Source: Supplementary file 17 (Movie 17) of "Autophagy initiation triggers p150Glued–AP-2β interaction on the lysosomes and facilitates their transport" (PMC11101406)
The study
The authors use rat neurons, Rat2 rat fibroblasts and HEK293T cells to test whether inhibiting the kinase complex mTORC1, mainly with rapamycin, affects the association of p150Glued with AP-2β, and what role autophagy, lysosomes, microtubules and the microtubule-binding protein CLIP-170 have in it.

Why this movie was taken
It is the vehicle control (label: DMSO) of a pair with a rapamycin-treated movie. Living Rat2 fibroblasts overexpress CLIP-170-GFP (green). CLIP-170 is a microtubule plus-end tracking protein, so the GFP reports where the protein is and whether it associates with dynamic microtubule ends. Single panel, one colour, no drug other than the solvent. The file has 600 frames. No clock is printed and the frame interval is not given in the main text; the length of the scale bar is not stated. Imaging was probably by spinning-disc confocal microscopy.

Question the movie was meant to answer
How is CLIP-170-GFP distributed in a control cell, and how does its signal behave over time, for comparison with rapamycin treatment?

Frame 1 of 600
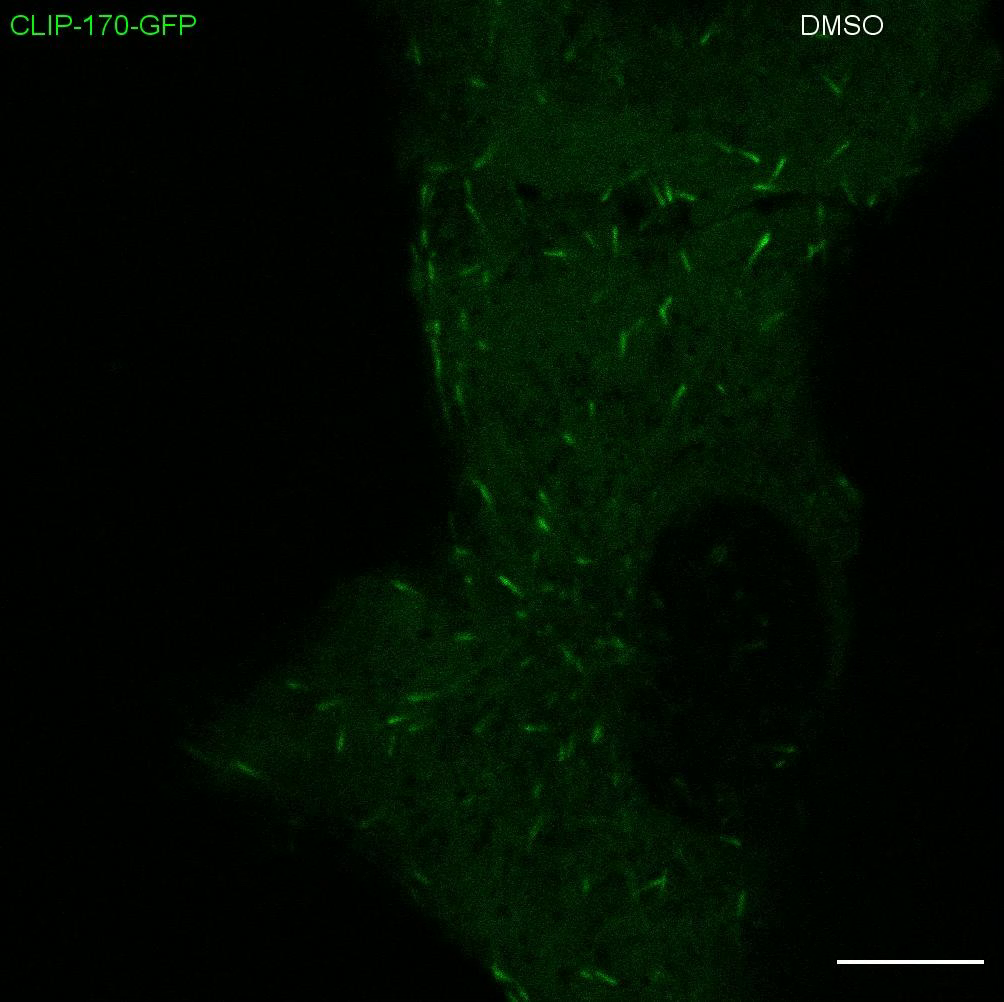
In these Rat2 fibroblasts, CLIP-170-GFP is split between a soluble cytosolic pool and short dashes that are most likely growing microtubule plus ends. From other work, CLIP-170 binds newly added tubulin and EB proteins through its CAP-Gly domains and turns over rapidly. Its comet reflects repeated binding near a growing end and fades when growth stops. Its C-terminal region can recruit p150Glued, bringing dynactin to plus ends, and can also fold back to inhibit the protein. mTORC1 is reported to phosphorylate CLIP-170, so the rapamycin pair asks whether inhibiting the kinase changes this plus-end binding; this DMSO cell supplies the baseline.

The cell starts with many separate dashes across the cytoplasm, some tapering from a brighter end, as expected if binding sites decay behind a growing tip. Several lie parallel to the lateral cell edge, suggesting microtubules there run along the cortex. Diffuse protein is largely excluded from the nucleus, and the few dashes over it probably mark microtubules passing above or below. Small dark spots in the cytosol are probably vesicles or other organelles. Despite overexpression, long coated microtubules or thick bundles are not evident, so tip selectivity seems preserved. Growth itself cannot be judged from one frame.

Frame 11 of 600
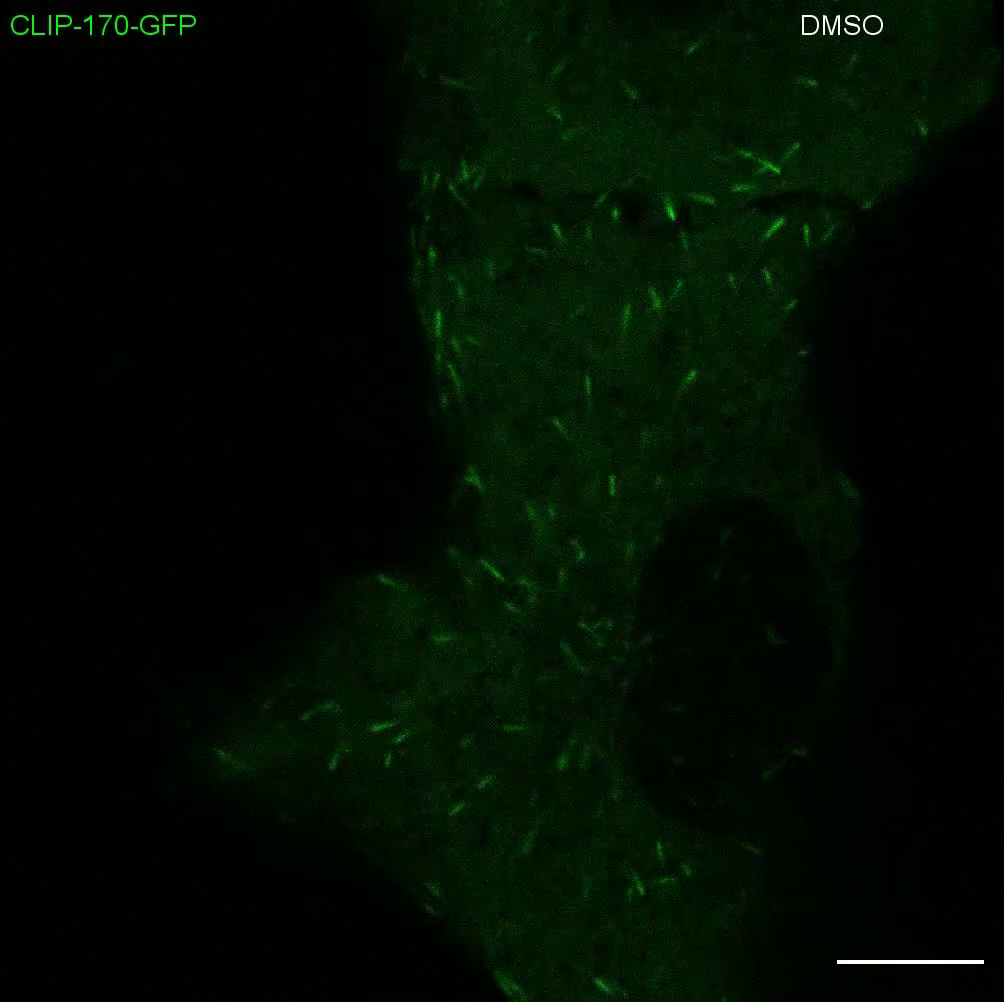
Microtubules are growing: most dashes advance in small, steady steps along their own long axes over this interval, and where a taper is visible the brighter end leads. Near the nucleus, several advance outward, toward the adjacent cell edge and into the pointed protrusion, as expected for an array with plus ends directed to the periphery. This movement confirms the earlier reading of these dashes as plus-end comets. CLIP-170 itself need not travel; from other work, it binds near fresh tubulin and soon dissociates, so the comet follows the growing tip.

Above the nucleus, two comets cross and separate again, so these microtubules probably lie at slightly different depths and pass without catching. A new comet brightens next to them, marking growth that has restarted or a tip entering the focal plane. The cytosolic pool and cell outline barely change, so turnover at the tips proceeds against a steady reserve. No speed can be given without the frame interval.

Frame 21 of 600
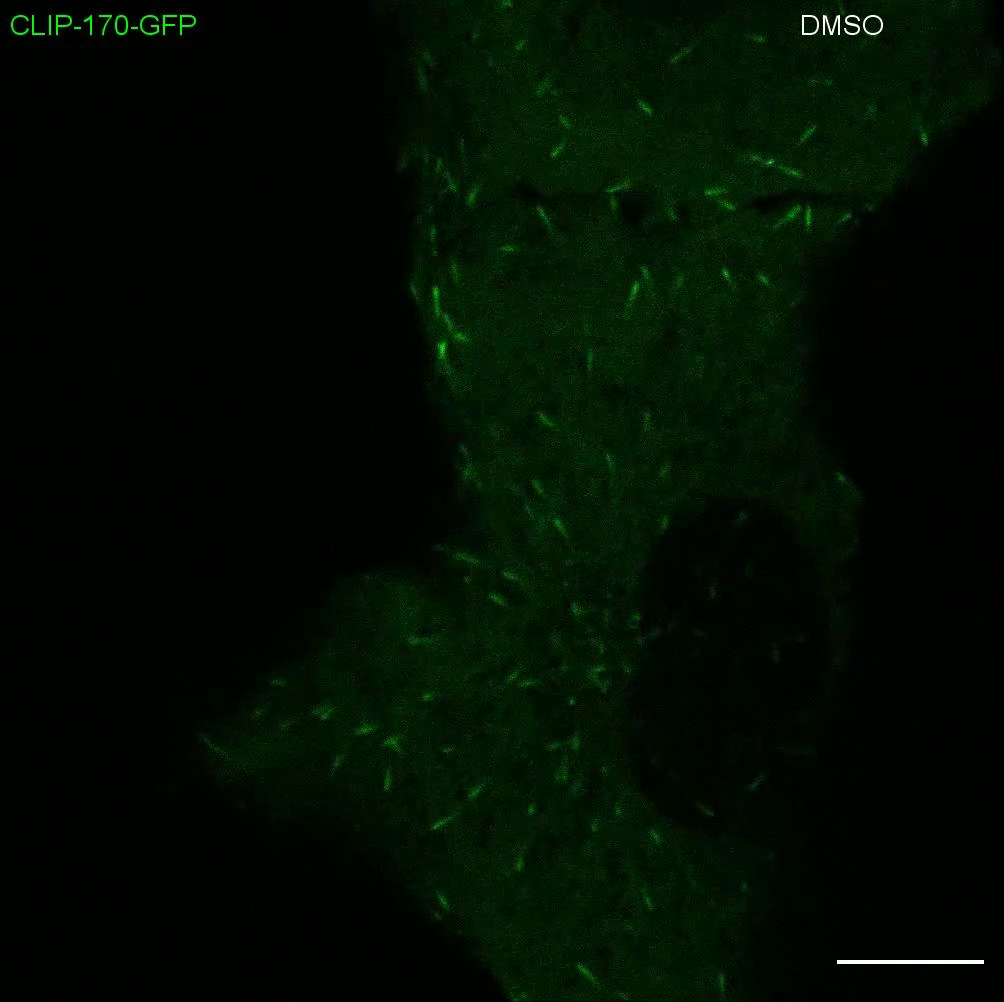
Individual microtubules now show different phases of dynamics. Most still grow: comets between the nucleus and the cell-cell boundary keep advancing away from the nucleus, and tips along the lateral edge elongate parallel to it, supporting cortical guidance there. Two other comets, one in mid-cytoplasm and one beside a dark gap at the boundary, advance little and then fade over several frames while their neighbours stay bright. This probably marks a pause or the start of shortening: with fresh binding sites no longer added, CLIP-170 dissociates as the old ones decay. Tips leaving the focal plane could look similar, and the uncoated microtubule is invisible here.

A fresh comet appears above the nucleus and extends, so local losses and gains coexist. In the upper cell, two crossed comets diverge, again passing without catching. The control cell therefore maintains its comet population through turnover of individual tips.

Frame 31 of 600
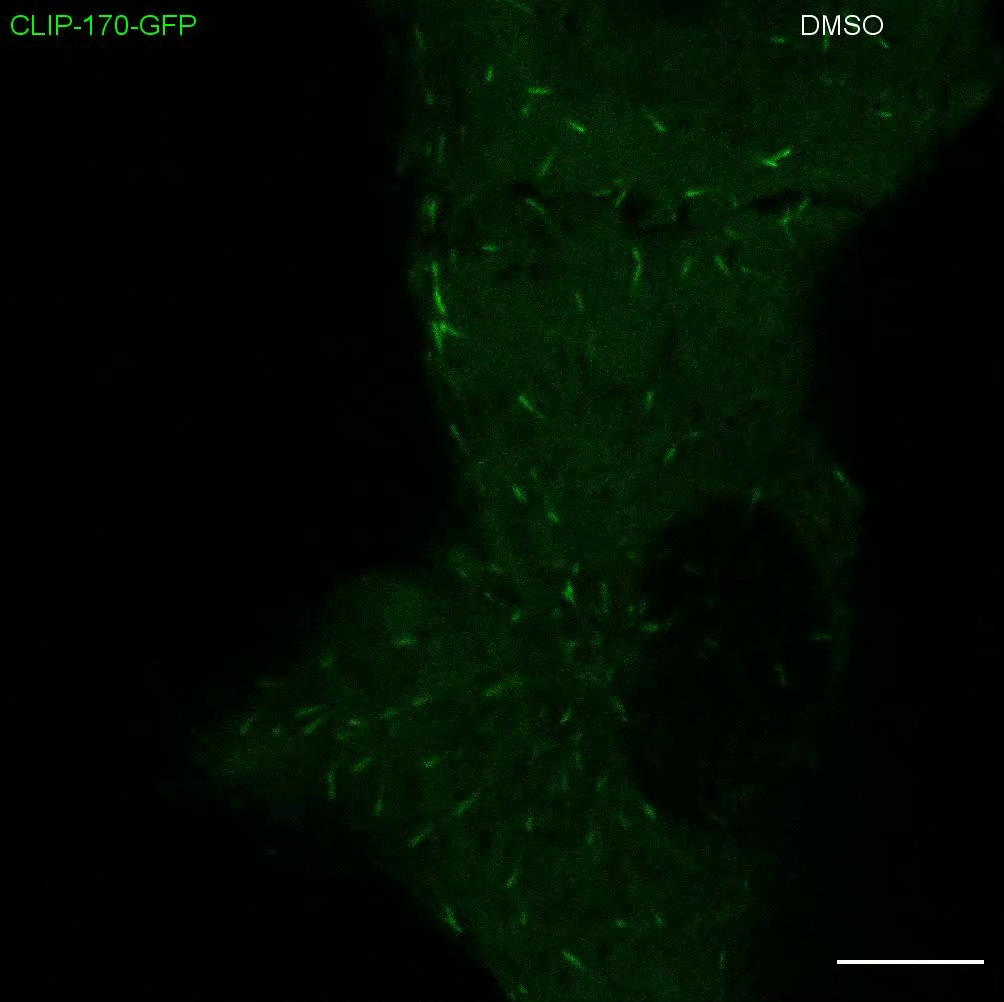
Microtubule growth is ending at the cell margins while it continues behind them. A comet at the very tip of the pointed protrusion fades out, and the pair beside the dark gap at the cell-cell boundary dims after advancing only slightly. Tips reaching the periphery probably stall or switch to shortening there and lose CLIP-170, though a change in focal depth could contribute. Behind them, comets in the protrusion keep moving outward, and others above the nucleus advance and brighten.

Below the boundary, two comets draw together into one kinked dash, and along the lateral edge several bright ones crowd into a V. Their microtubules probably converge on shared paths, and the extra brightness there may simply be summed tips, not more CLIP-170 per tip. One mid-cytoplasmic comet fades as another appears ahead of it, either a rescued or refocused tip or a separate microtubule. Labelling remains confined to short segments.

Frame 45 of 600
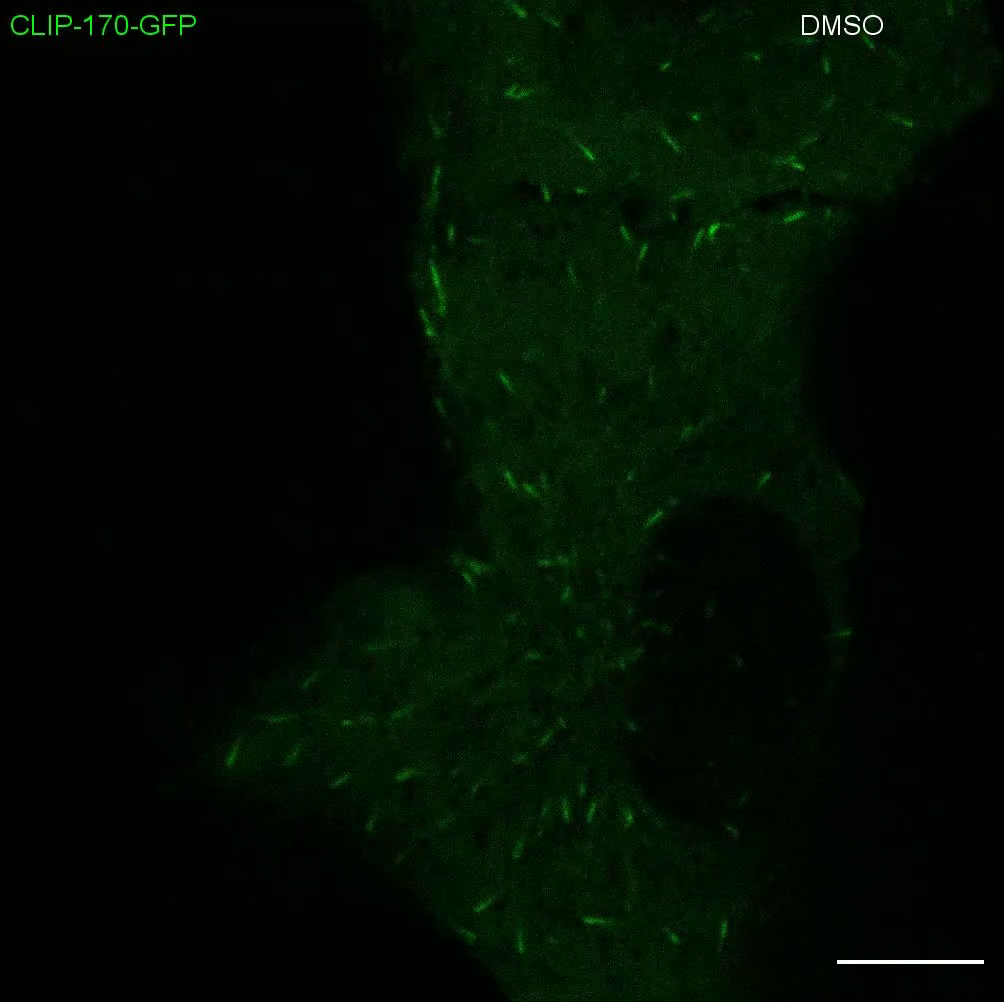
Microtubules of both neighbouring cells are growing toward their shared boundary from opposite sides. Two comets in the upper cell descend toward it while others in the lower cell climb to it. Just below the boundary, a pair converges into a brighter cluster, again probably summed tips. The kinked dash noted earlier now opens into two separate comets, so it was a temporary meeting of two tips, not a lasting merger. Beside the dark gap, a comet brightens and lies along the boundary with little advance, so growth there has recovered or a new tip has arrived.

At the lateral edge, the V passes through a hook and then resolves into dashes parallel to the edge, suggesting that an oblique microtubule bent and continued along the cortex. A bright comet again occupies the protrusion tip, and a fan of comets advances away from the nucleus below it. Mid-cytoplasmic comets dim meanwhile, so individual tips turn over while CLIP-170 keeps its short, tip-restricted pattern.

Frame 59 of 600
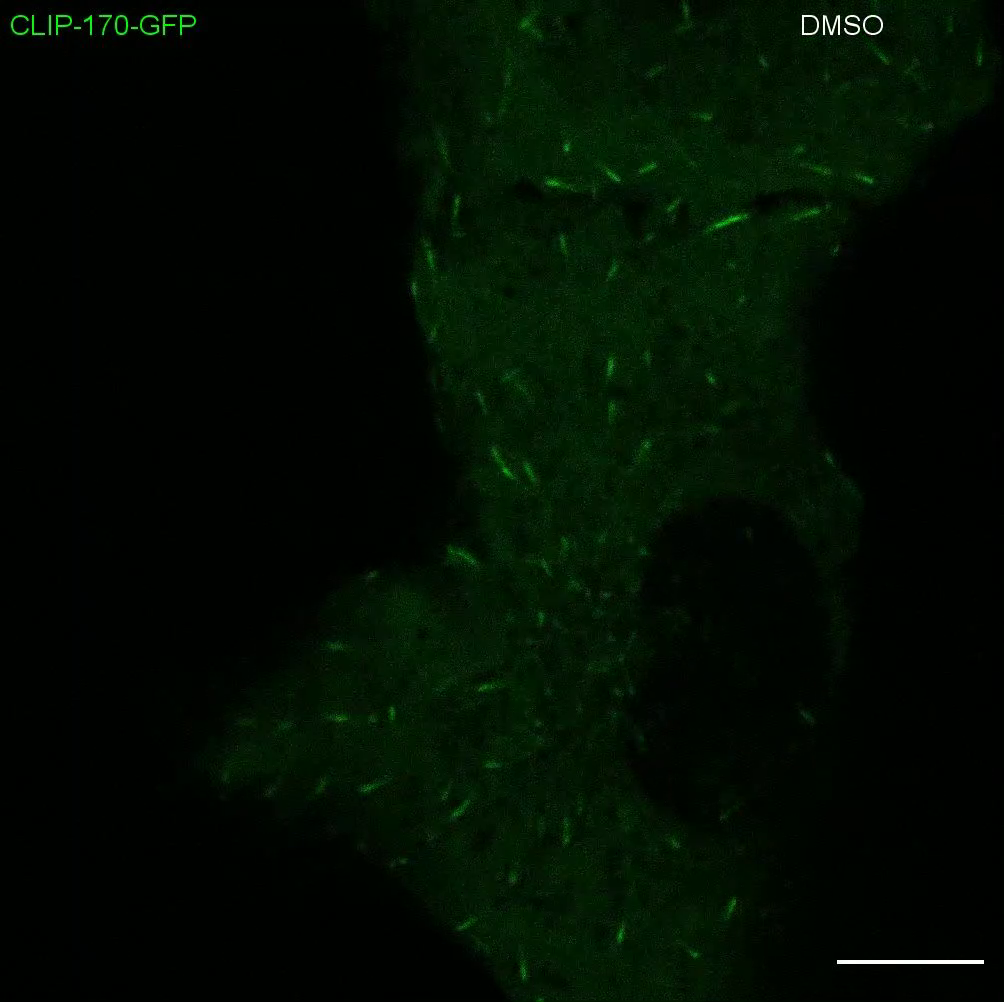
Microtubules reaching the cell-cell boundary are now turning to grow along it. In the lower cell, the two converging tips fuse optically into one kinked dash, which straightens into a long comet parallel to the boundary as it advances toward the dark gap. Its length probably reflects two tips overlapping end to end on a shared path, although faster growth lengthens comets too. In the upper cell, a horizontal comet lengthens along the opposite side, so cortical guidance, inferred earlier at the free edge, probably acts at this contact as well.

In mid-cytoplasm, two comets climb slowly in tandem along nearly one line, suggesting neighbouring microtubules on a common track. Meanwhile, the comet at the protrusion tip shifts slightly and then dims, again consistent with growth ending at the margin, while another behind it still advances outward. CLIP-170 remains confined to tips, even where microtubules align.

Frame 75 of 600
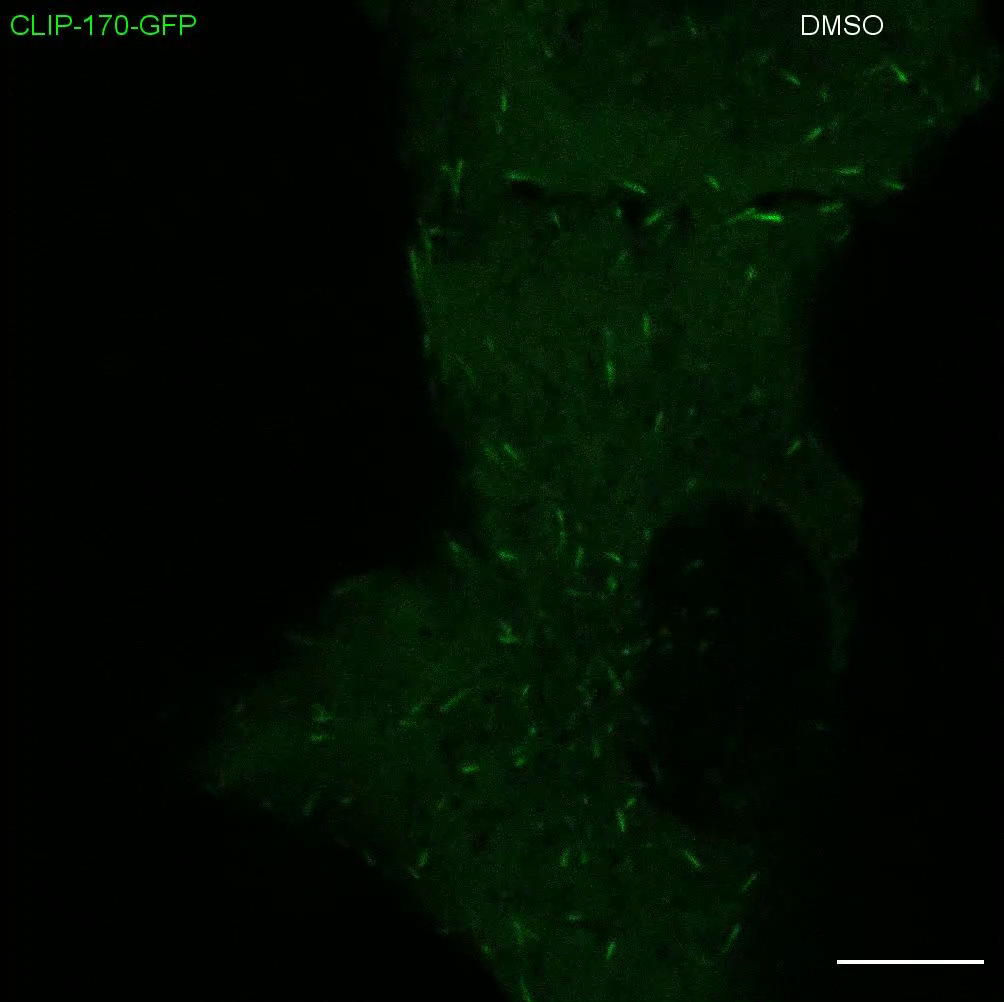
Microtubules that reach the cell-cell boundary keep growing along it, supporting guidance at this contact. The long comet in the lower cell bends as it meets the dark gap and its leading part turns to follow the underside, leaving a dimmer oblique segment behind. This fits the earlier idea of two overlapping tips, which now appear to be separating. In the upper cell, one comet glides along the boundary toward the lateral edge, while others advance the opposite way, so microtubules from both directions use this margin.

The mid-cytoplasmic tandem shows individual control of growth. The trailing comet closes on its leader and they briefly look like one long dash; then the leader dims while the follower stays bright. The leader probably paused and lost CLIP-170, as a parallel neighbour kept climbing.

At the protrusion tip comets have thinned out, whereas short ones have gathered beside the nucleus, perhaps newly nucleated microtubules leaving a centrosome or Golgi not labelled here. CLIP-170 stays tip-restricted.

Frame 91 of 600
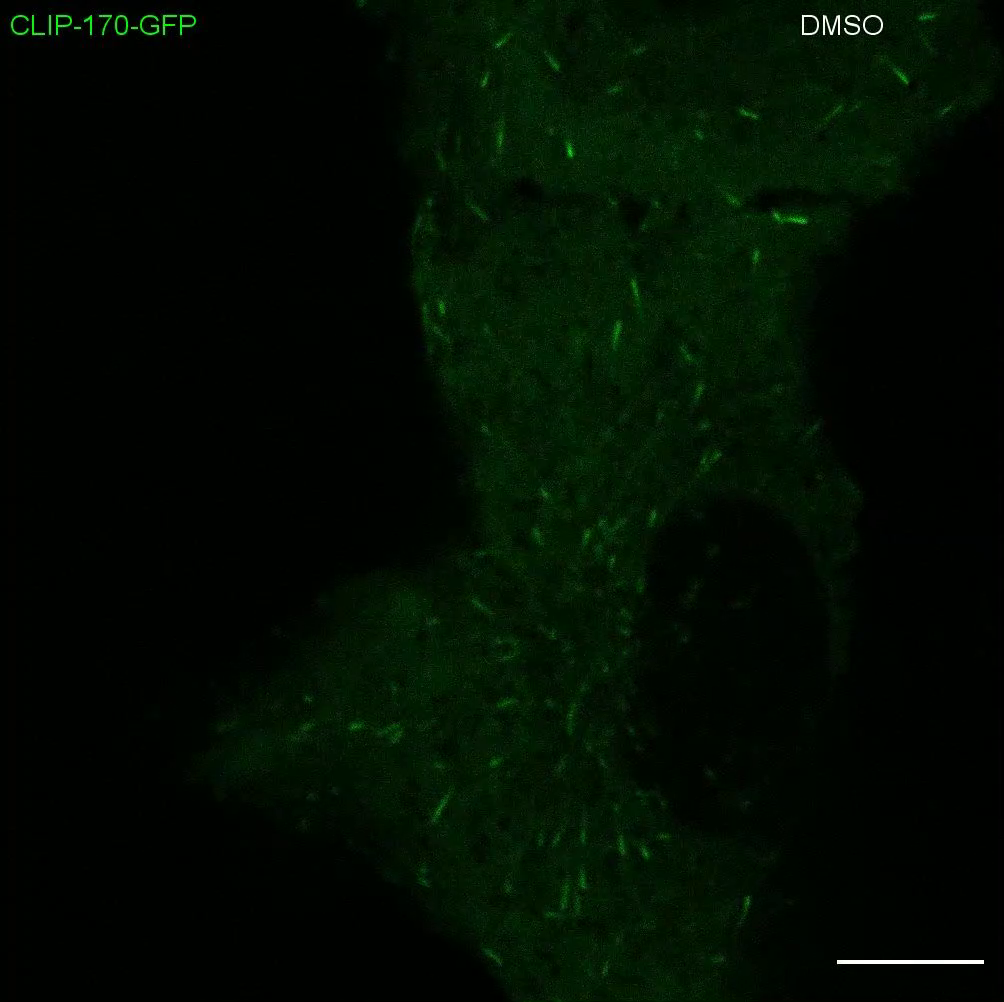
Microtubules are now growing away from the region beside the nucleus in several directions. Comets fan out toward the lower end of the cell, a row of them lines the protrusion that had thinned out, and others climb toward the cell-cell boundary. This radial pattern strengthens the case for an organizing centre next to the nucleus, probably the centrosome or Golgi, which would keep resupplying the margins.

In mid-cytoplasm, the follower of the tandem keeps climbing slowly after its leader is lost. Its parallel neighbour dims, then brightens and lengthens a little farther along the same line. That tip may have paused and resumed growth, regaining CLIP-170 as fresh tubulin was added, although a brief change of focus would look similar.

Under the dark gap, the bright comet creeps along the boundary while the oblique segment behind it fades. This could be a second tip that stopped growing, or simply decay of the first comet's tail. CLIP-170 remains tip-restricted, without extended coating of the lattice.

